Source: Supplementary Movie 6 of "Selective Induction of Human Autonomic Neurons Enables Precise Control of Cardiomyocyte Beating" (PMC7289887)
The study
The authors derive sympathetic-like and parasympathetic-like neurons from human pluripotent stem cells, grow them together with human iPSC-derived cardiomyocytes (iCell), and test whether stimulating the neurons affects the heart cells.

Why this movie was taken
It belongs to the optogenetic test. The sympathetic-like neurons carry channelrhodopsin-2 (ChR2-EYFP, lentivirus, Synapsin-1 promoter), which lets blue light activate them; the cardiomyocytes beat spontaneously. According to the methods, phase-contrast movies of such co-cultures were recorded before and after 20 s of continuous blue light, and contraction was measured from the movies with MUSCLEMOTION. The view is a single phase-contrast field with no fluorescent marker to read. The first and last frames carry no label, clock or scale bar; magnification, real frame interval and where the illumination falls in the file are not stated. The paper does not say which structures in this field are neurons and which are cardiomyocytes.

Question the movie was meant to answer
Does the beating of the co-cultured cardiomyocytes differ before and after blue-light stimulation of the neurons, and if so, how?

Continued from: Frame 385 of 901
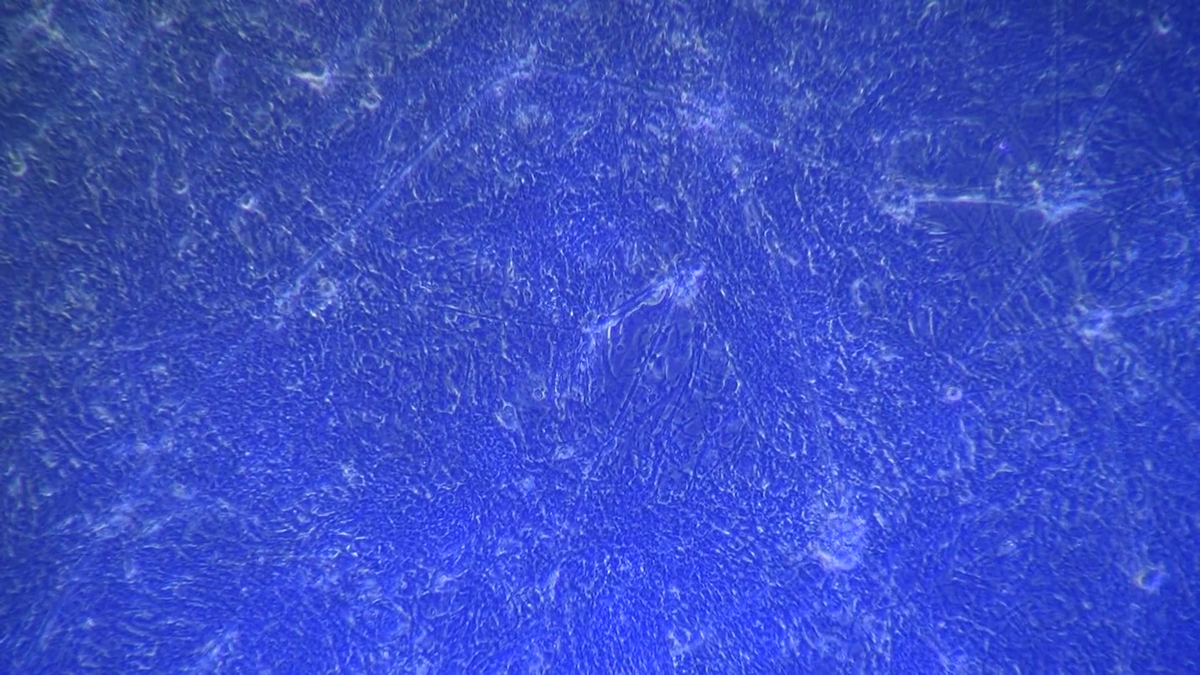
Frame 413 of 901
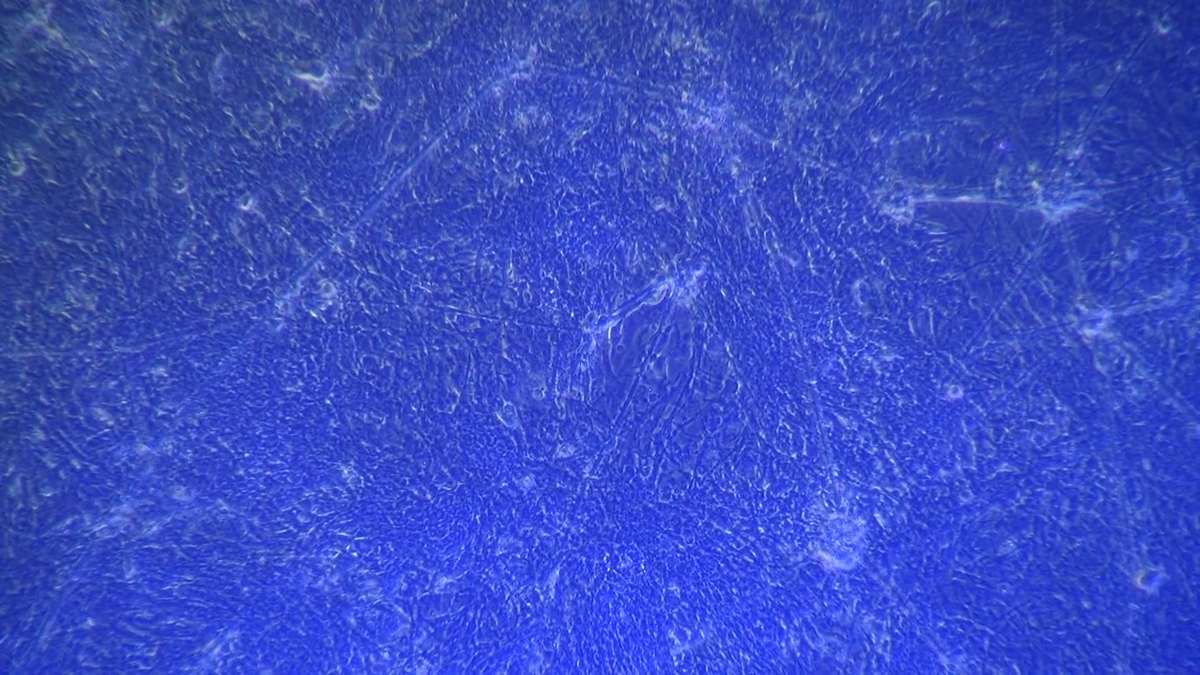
The heart cells relax fully from the beat at frame 385 by about 391, rest, and beat again with a peak at 407, so that by 413 they have almost relengthened once more. The two beats start 22 frames apart, still about one and a half times the baseline rate. The round body right of the central clump, the rounded cell to its lower left, the left-hand clump and its strand all go out and back with each beat.

Complete relengthening between beats shows that calcium clearance keeps pace with the faster rhythm. The stretched, anchored layer, including the patch of elongated cells below the central clump, would help pull the muscle back.

The layer builds up no lasting tension under continuing light. The rate increase over baseline is now well supported by successive beats, but its cause is not: noradrenaline from channelrhodopsin-driven neurons, direct depolarisation of coupled cells and warming would all quicken the beat.

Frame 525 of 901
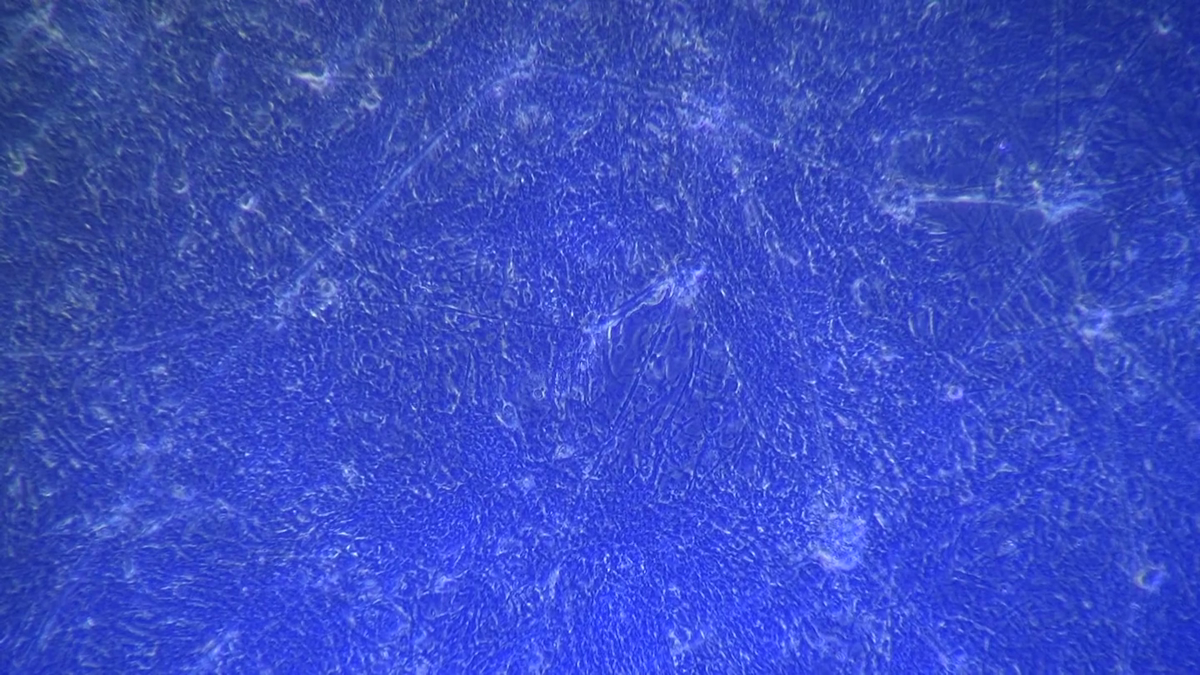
The heart cells keep beating fast under steady light, but their rhythm begins to slacken. Five beats peak near frames 429, 453, 475, 497 and 523, and the intervals lengthen from about 22 to 25 frames, so the rate drifts from about 1.5 to about 1.35 times baseline. The sheet moves about as far in each beat and relaxes fully between beats.

Fading under constant light has several possible causes. Channelrhodopsin-2 current sags to a plateau in other neurons, firing may adapt, transmitter stores may run down, or β-receptors may begin to desensitise. In the muscle itself, rapid beating loads the cells with sodium, and the sodium pump then carries more outward current, which slows pacemaking.

The image brightness is now steady, so the fade is unlikely to come from a failing lamp. If noradrenaline were raising cAMP and PKA activity, stronger and shorter twitches would be expected with the rate. The twitches are at most slightly shorter and no stronger, so a full sympathetic effect is not shown.

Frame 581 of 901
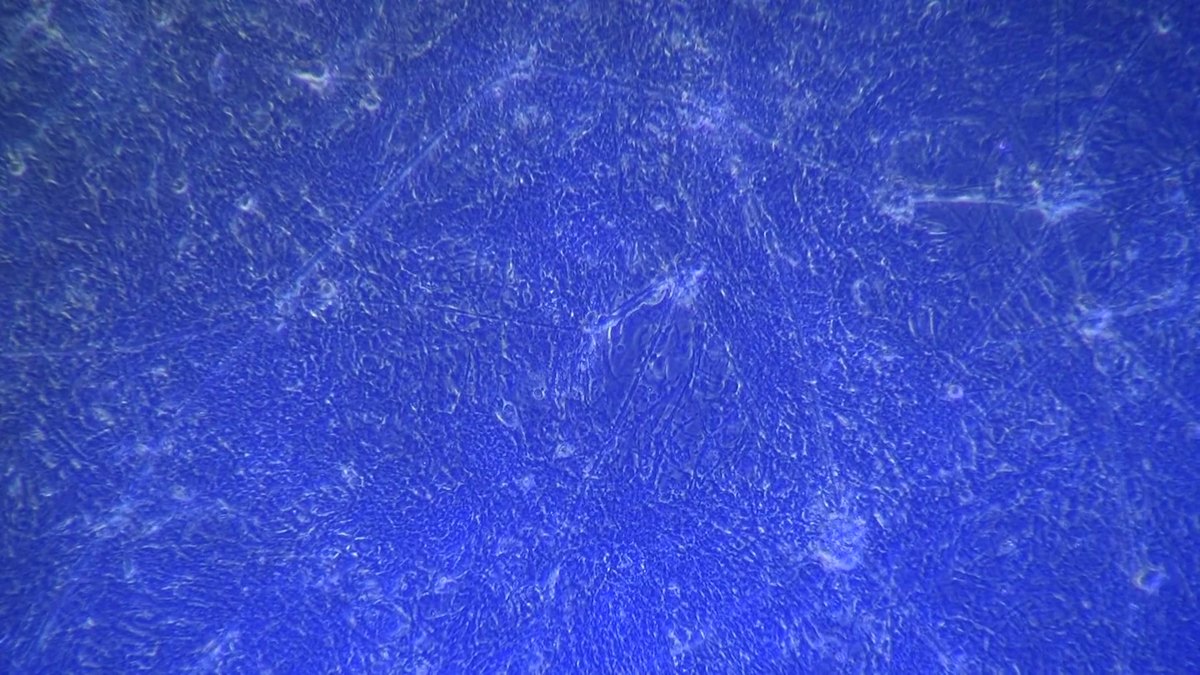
The heart cells finish the beat in progress at frame 525 and contract twice more, with peaks near 547 and 571, then rest to the end of the stretch. The intervals are now about 24 frames, so beating remains about 1.4 times baseline, slower than the 1.6 times seen just after the light came on. Thirteen beats have occurred under the light, in a span that would have held eight or nine at the resting rhythm.

Each contraction is about as large as at baseline and about 7% briefer at half height. Faster calcium re-uptake through phospholamban would shorten the twitch, but a shorter cycle can do so by itself, so this is weak evidence for β-adrenergic action. The sites that move first and last are the same as before the light, which suggests that excitation still enters the field from the same side and that the light has sped up the existing pacemaker without creating a new one in view.

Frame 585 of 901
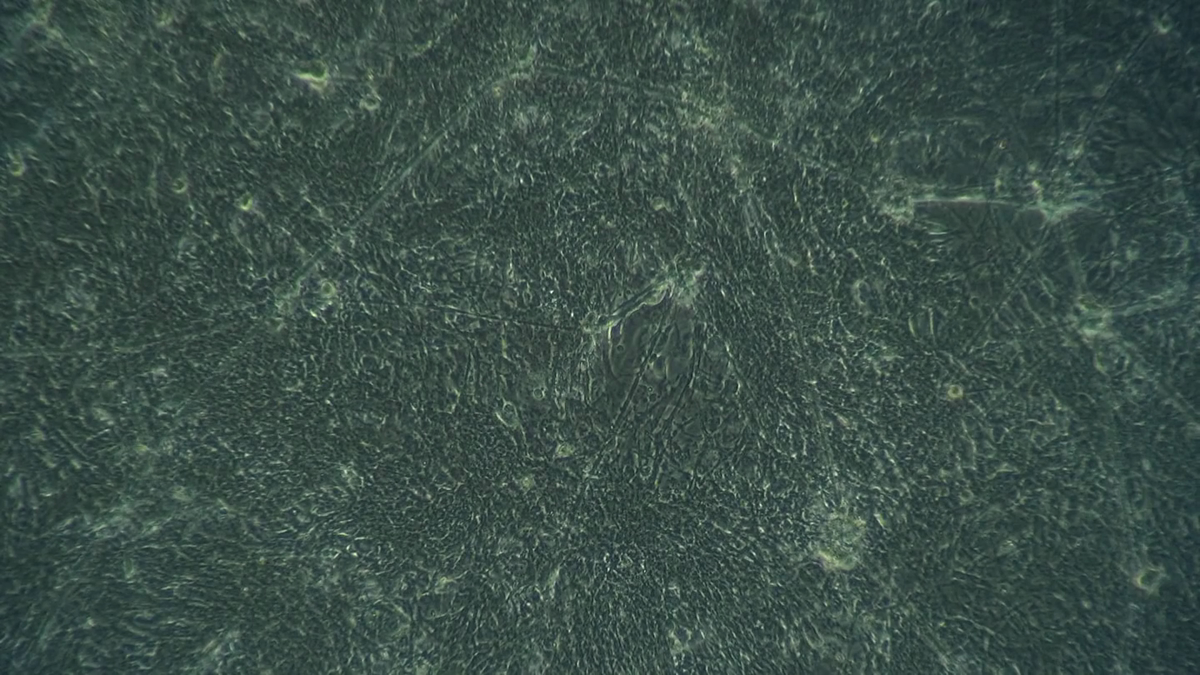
The neurons lose their stimulus here: blue light is on in frame 583 and off in 584. Without it, channelrhodopsin-2 closes within tens of milliseconds in other neurons, so the light-driven current should stop and the membrane repolarise, though no firing is reported here. The switch falls while the muscle is at rest, about 16 frames after the last beat began, and no twitch or rebound occurs at that moment. The image is still as dim as it was under the light, so the camera had lowered its exposure and the stimulus itself probably stayed constant.

The next beats are the test of mechanism. Noradrenaline lingers until it is taken back up or diffuses away, and cAMP and PKA-added phosphates typically take seconds to minutes to be removed, so a sympathetic effect should outlast the light. A current carried directly into the muscle would end with it.

The light lasted about 292 frames. If that is the full 20 s protocol unedited, the file runs at about 15 frames per second and the resting interval is about 2.3 s.

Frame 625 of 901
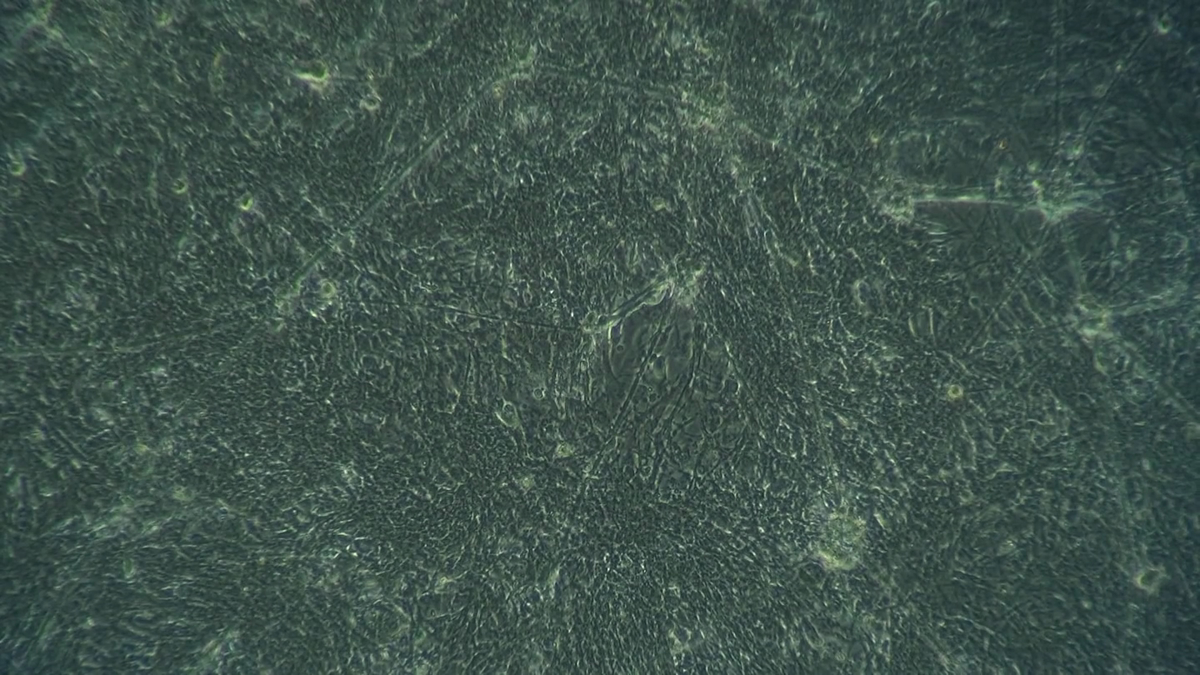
The heart cells slow down as soon as the light ends. They stay at rest until about frame 611, then give one full beat that peaks at 615 and is relaxed by 625. It begins 44 to 45 frames after the last beat under light, nearly twice the interval just before switch-off and about a third longer than at baseline. The contraction is at least as large as the earlier ones.

This does not fit a simple lingering sympathetic drive, because noradrenaline, cAMP and phosphorylated targets should have kept the muscle fast for longer. A depolarising drive that stops with the light fits better. The overshoot into slowness resembles overdrive suppression: in guinea-pig hearts, rapid pacing lengthens the pause that follows (PMC4332283), classically because sodium loaded during fast beating raises the outward pump current. Rapid clearance of transmitter at close contacts, or an inhibitory co-transmitter, could contribute. This stretch lasts 1.3 to 2.7 s, depending on whether the file runs near 30 or 15 frames per second.

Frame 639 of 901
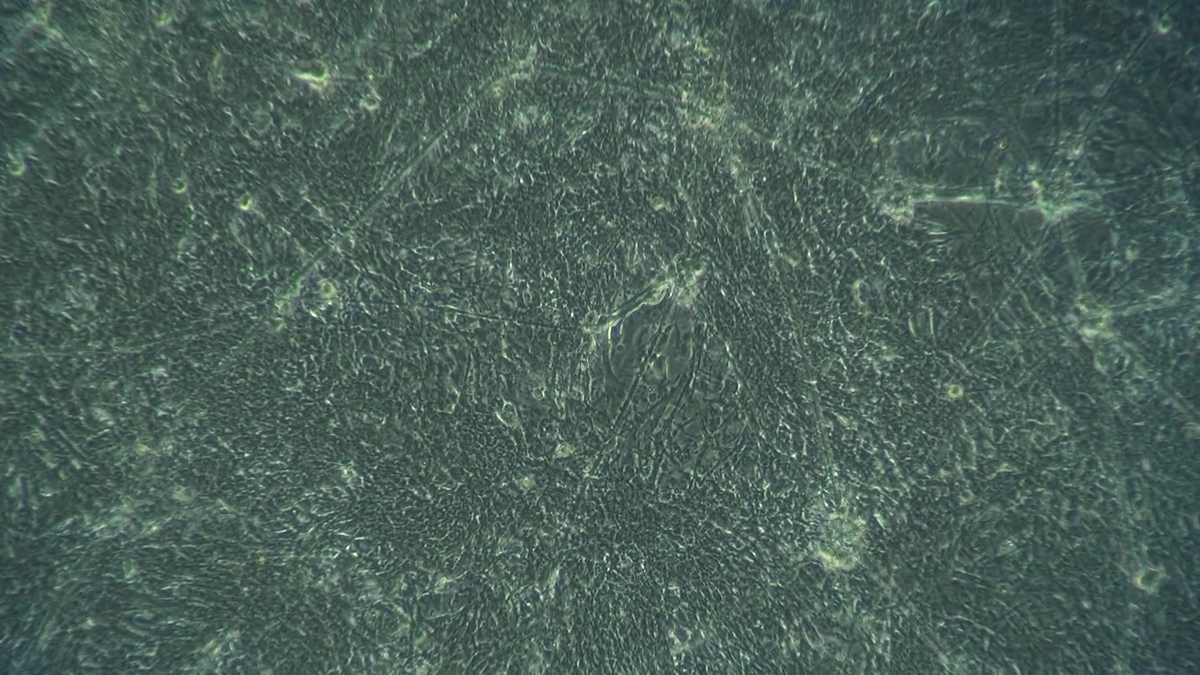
The heart-cell layer stays at rest through this early post-stimulation window. The elongated cells below the central clump, the clump's strand and the rounded cluster to its lower right hold their spacing, with no shortening. The stillness is informative because the previous beat began near frame 612: at the rhythm seen late in the light, another contraction would have begun by about frame 637. It has not, so the light-driven acceleration is already gone.

The pacemaker therefore fell back within about one cycle of the channels closing, faster than I would expect if cAMP and PKA were holding the rate up. If noradrenaline is still present around the cells, it is not enough to keep them beating fast.

The whole field brightens slowly, without any cell moving. This is probably the camera re-adjusting after the blue light, mirroring the earlier fade, and a contraction measure must allow for it.

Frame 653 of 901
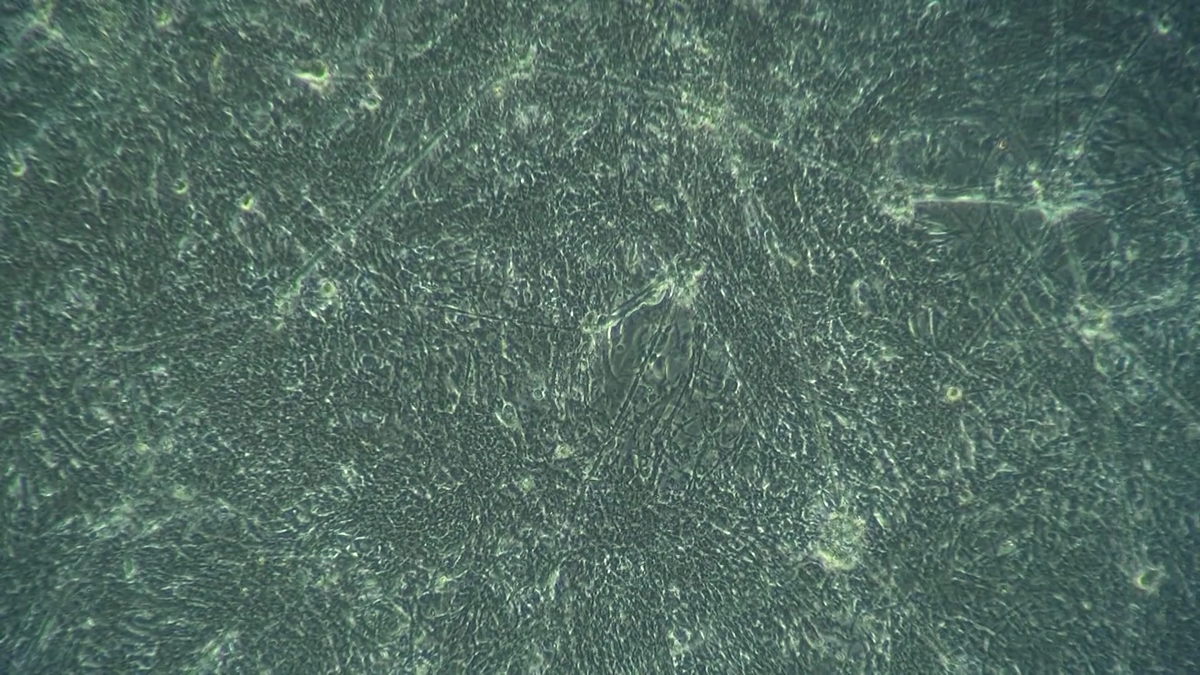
The heart-cell layer begins its second beat since switch-off at the very end of this stretch. The sheet rests through frame 651 and by 653 is about halfway into shortening. The round body right of the central clump, the rounded cells to its lower left and the left-hand clump all start to move, while the central clump barely does.

The step fits within two frames, roughly 0.07 to 0.13 s, as expected for calcium-driven shortening in coupled cells. The beat begins 40 to 41 frames after the one near 612: shorter than the first interval after the light, but still about a fifth longer than at baseline. The pacemaker is thus slow and beginning to recover.

If noradrenaline were still acting, its signature would be shorter intervals than at baseline. The opposite is seen, so any sympathetic effect on rate has either ended with the light or is outweighed by whatever suppresses the pacemaker afterwards.

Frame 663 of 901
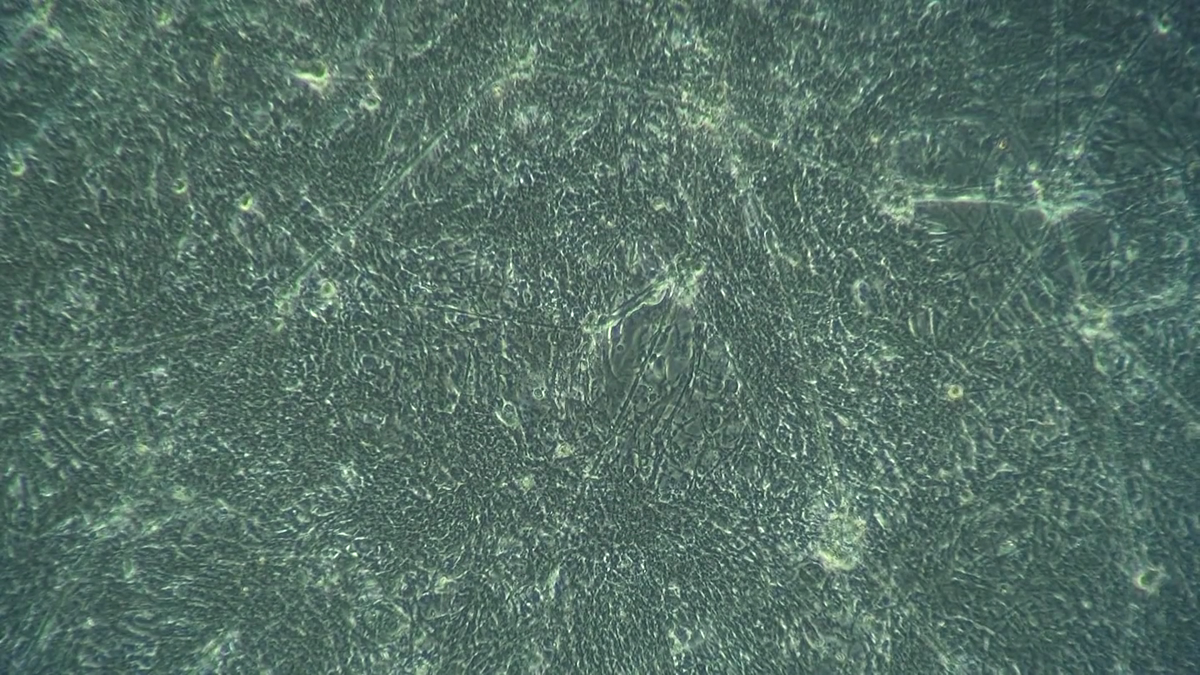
The heart-cell layer completes the beat that began near frame 653. Shortening peaks at 655 to 657, is half gone by 659, and the sheet is nearly back at its resting layout by 663. The small round body right of the central clump goes out and returns with it. The cells around the left-hand clump and its long strand take part as well, though they move less than the strongest sites, so the contraction spans the field and is not a local tug.

The twitch lasts about six frames at half height and is about as large as those at baseline. The muscle's ability to shorten and to clear calcium therefore appears intact after the fast beating; what differs is how long the pacemaker waits between beats. A muscle tired by the rapid run, or injured by the light, would more likely contract weakly or relax slowly, and neither is seen here.

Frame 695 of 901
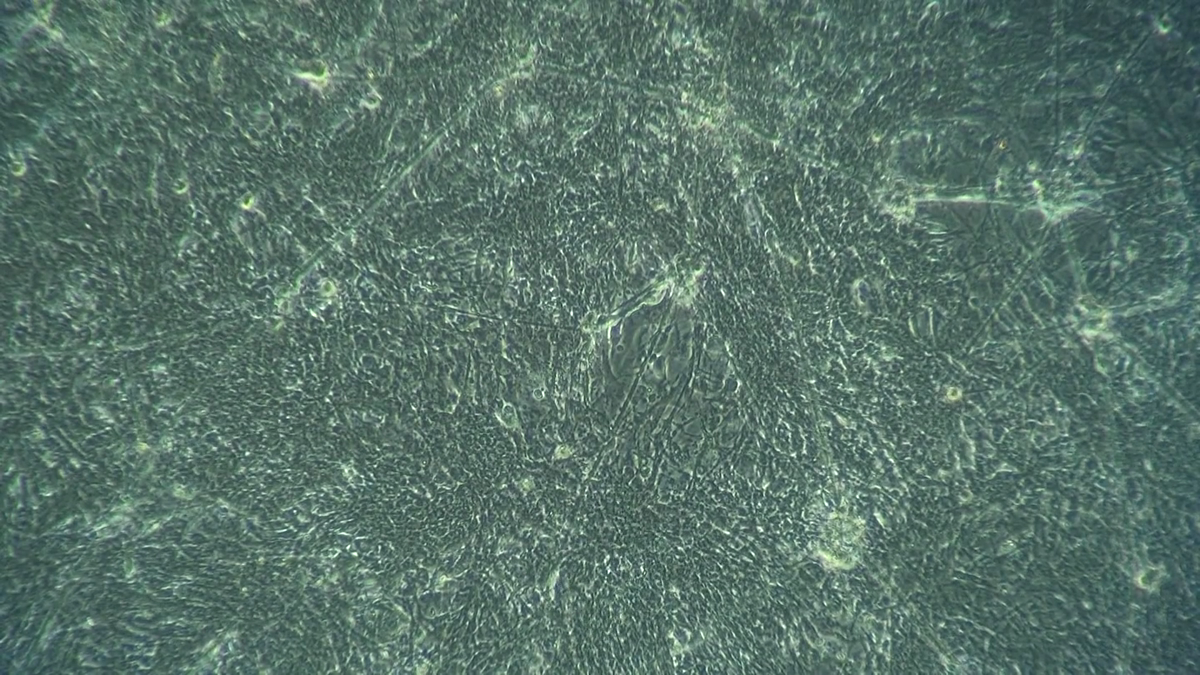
The heart-cell layer rests until about frame 690 and then beats, reaching peak shortening at 695. The round body right of the central clump and the rounded cell to its lower left move together, as in every earlier beat, and the rest of the sheet moves with them. The beat begins 39 frames after the one near 653, so the intervals since switch-off run 44 to 45, then 40 to 41, then 39 frames: the pacemaker is speeding up again but is still slower than its baseline of about 34.

This gradual shortening fits recovery from suppression, for example sodium loaded during the fast run being pumped out and the outward pump current declining. Decay of a slow inhibitory signal, such as acetylcholine from some neurons, would look similar. A decaying noradrenaline signal would run the other way, from fast toward slow, so the trend is not a simple wash-out of sympathetic drive.

